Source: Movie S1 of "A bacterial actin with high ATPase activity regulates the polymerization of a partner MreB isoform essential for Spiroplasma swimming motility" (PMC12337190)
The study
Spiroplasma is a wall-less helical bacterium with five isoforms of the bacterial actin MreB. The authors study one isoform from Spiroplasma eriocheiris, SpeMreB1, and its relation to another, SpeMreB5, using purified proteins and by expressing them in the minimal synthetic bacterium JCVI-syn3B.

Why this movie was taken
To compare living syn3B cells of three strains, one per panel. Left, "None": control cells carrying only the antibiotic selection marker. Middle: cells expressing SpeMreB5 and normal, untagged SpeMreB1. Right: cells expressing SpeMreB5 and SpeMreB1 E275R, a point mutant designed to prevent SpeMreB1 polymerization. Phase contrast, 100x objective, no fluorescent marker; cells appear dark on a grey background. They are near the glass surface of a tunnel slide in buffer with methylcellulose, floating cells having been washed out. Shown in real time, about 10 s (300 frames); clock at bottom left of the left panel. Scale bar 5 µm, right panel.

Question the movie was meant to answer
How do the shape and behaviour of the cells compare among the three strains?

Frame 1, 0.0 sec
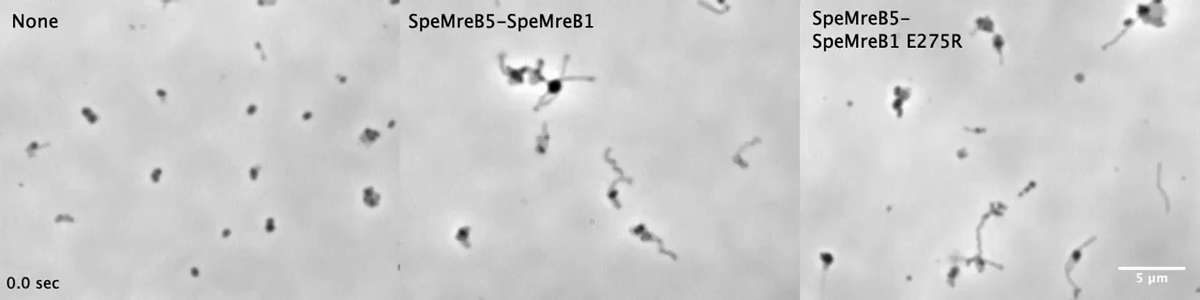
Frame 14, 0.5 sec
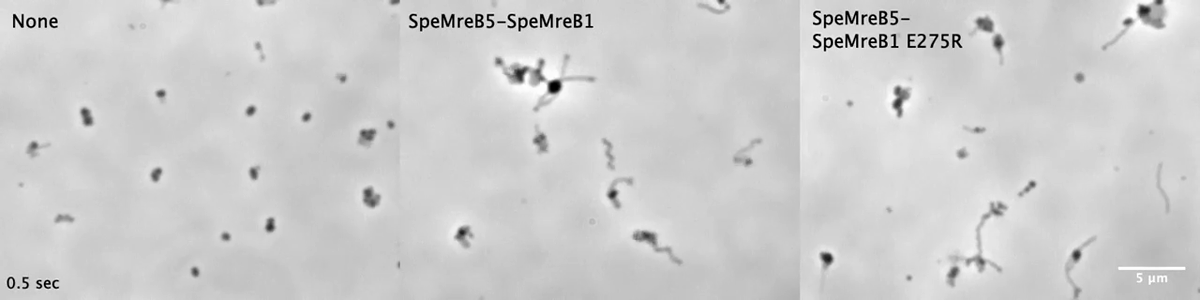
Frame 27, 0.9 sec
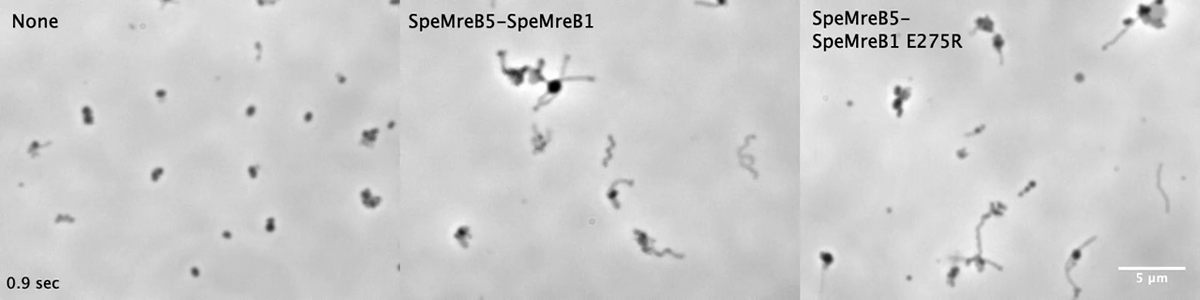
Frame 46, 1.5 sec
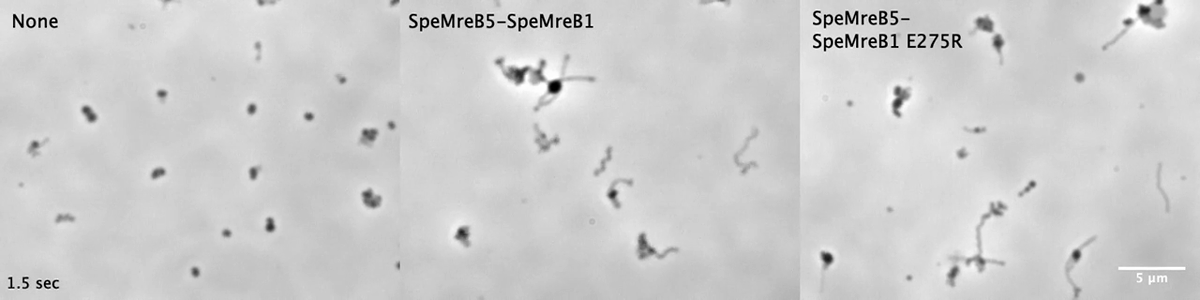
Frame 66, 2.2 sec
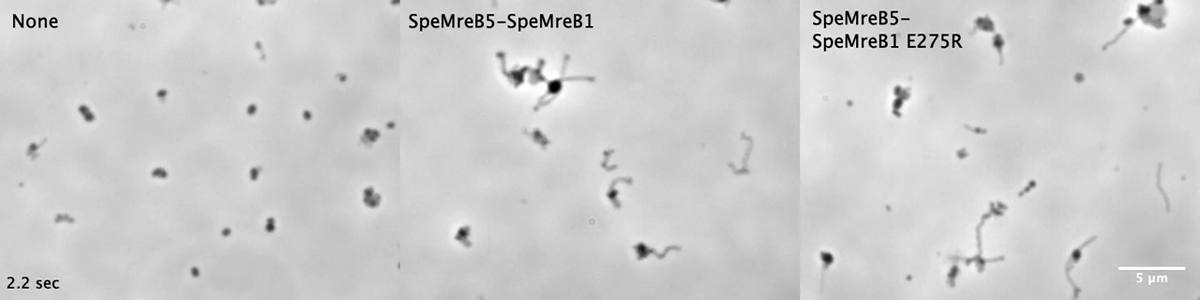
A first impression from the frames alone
Starting ends come in runs, and steps point toward the starting end. Seen: about eleven bends start or are under way. They start nearer the curved cell until about 3.1 s, from the far end until about 7.1 s, then nearer again. The clearer steps, about 0.5-1 µm, go toward the starting end, so the cell makes a roughly 2 µm excursion and returns. Known: Spiroplasma moves mostly toward its tapered tip and sometimes reverses. Inference: two or a few MreB isoforms in a cell without that tip may give a motor with short-lived polarity memory, so pushing works but persistent direction is missing. One cell and few runs could produce this by chance.

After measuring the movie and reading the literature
Built swimming cell steps toward bend's starting end
In one artificial cell given two Spiroplasma actin proteins, body bends started at either end, and the six clear steps among eleven bends all went toward the end where the bend began; the order in which the ends were used could be chance.

The proposed memory for one end is not supported. In the one scorable cell, eleven bends started far, near three times, far four times, near three times. Four runs or fewer arise in 11% of shuffles and 17% of fair-coin sequences, and none of the 32 ways of relabelling the five uncertain bends reaches 5%. The first reader's order also fails at the start: the bend under way in frame 1 is first seen at the far end and runs down. The decisive test, many switches in many unbranched cells, cannot be run on these movies.

What survives is the link between a bend's starting end and the step. A bacterium that swims by passing bends down its body is pushed toward the end where they begin. Spiroplasma usually swims toward its tapered tip; reconstituted syn3Bsw cells were reported to lack that tip. I read all 300 frames of the zigzag cell and traced its midline. Six of eleven bends moved it 0.5-0.95 µm, more than the largest quiet displacement of 0.43 µm, and all six went toward the starting end. That holds for all 12 averaging choices. Against it, four bends produced no clear step and one, in an uncertain event, an opposed step of 0.42 µm. Exact label shuffling gives p = 0.011 for all eleven and 0.05 for the six securely labelled; shifting the order can give no better than 0.09. Scoring was by eye; an automatic slope agreed in sign for 11 of 11, but three were weak. Static neighbours moved under 0.05 µm, so drift is not the cause. The outward and return excursion of about 2 µm is real in projection.

Depth and handedness were not measured, and the missing tip as the cause is inferred. The tagged-SpeMreB1 movie and the E275R panel hold no swimming cell, so repetition is untested.

The source paper reports only the motile fraction; Fig. 4A shows another cell with bends at both ends, without comment, and Fig. S5 a still cell. The mechanics are known: reversing kink travel reverses Spiroplasma swimming. Poor continuity in reconstituted cells and a possible role of the missing tip were published in 2022, and engineered Mycoplasma start kinks irregularly. What is left is one two-MreB cell using both ends and stepping accordingly: a new case of a known kind.

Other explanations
1. Independent end choice at each switch (about 0.5). For: run tests not significant under any of 32 relabellings. Against: 7 of 10 transitions reuse the same end.
2. Short-lived polarity memory in the filaments (about 0.2). For: LLL, UUUU, LLL after the first bend. Against: first bend breaks the pattern; p 0.11-0.17; 5 of 11 labels uncertain; one cell. The needed test, hundreds of switches in many cells, cannot be run here.
3. Position or tilt bias rather than memory (about 0.2). For: the cell starts touching the curved neighbour and tilts out of focus at about frames 214-240. Against: no measured z; not testable here.
4. Mis-scored direction through projection (about 0.1) as the whole source of the run pattern. It could change up to 5 labels; of the six large steps only 289-299 has an uncertain label.
5. Drift or flow causing the steps: excluded; static references move <0.05 µm and steps go both ways.

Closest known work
Nearest: PMC8432965 (opened), review: cells sometimes reverse the direction of kink travel, 'resulting in swimming reversal'; cooperativity 'not completely directed'. Same link of kink direction to swimming direction; native Spiroplasma with a tip.
PMC9710875 (opened): the MreB1+MreB5 pair makes syn3B helical and swimming; syn3Bsw (seven genes) shows 'little continuity in the rotation that hampers long-distance traveling', suggested to reflect poor cooperativity, the missing tapered pole and possibly less fibril. Same host; no starting-end order in the text read; its movies and figure images were not viewed.
PMC5289999 (opened): 30 of 35 swimming S. eriocheiris moved tip-first; reversals occur.
PMC9663586 (opened): Mycoplasma with Spiroplasma MreBs and fibril: kinks 'initiated irregularly', no directional motility.
PMC6244147 (opened): large fluctuations in S. citri motility.
PMC13310577, PMC13310574 (opened, passages): no starting-end sequence found.
PMC7099143: not available.
Left as new: one two-MreB cell seen starting bends at both ends and stepping accordingly.

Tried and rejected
First tracing fragmented the cell in several frames; replaced by hysteresis thresholding. The right-hand motile cell as a second test: branched and folded, not scorable. Drift as cause: rejected. The borderline run result after dropping the first bend (0.048) was not accepted, because the drop is a choice made after seeing the data. Relabelling the five uncertain bends did not rescue the runs. Scoring was not blind and no second observer was available.

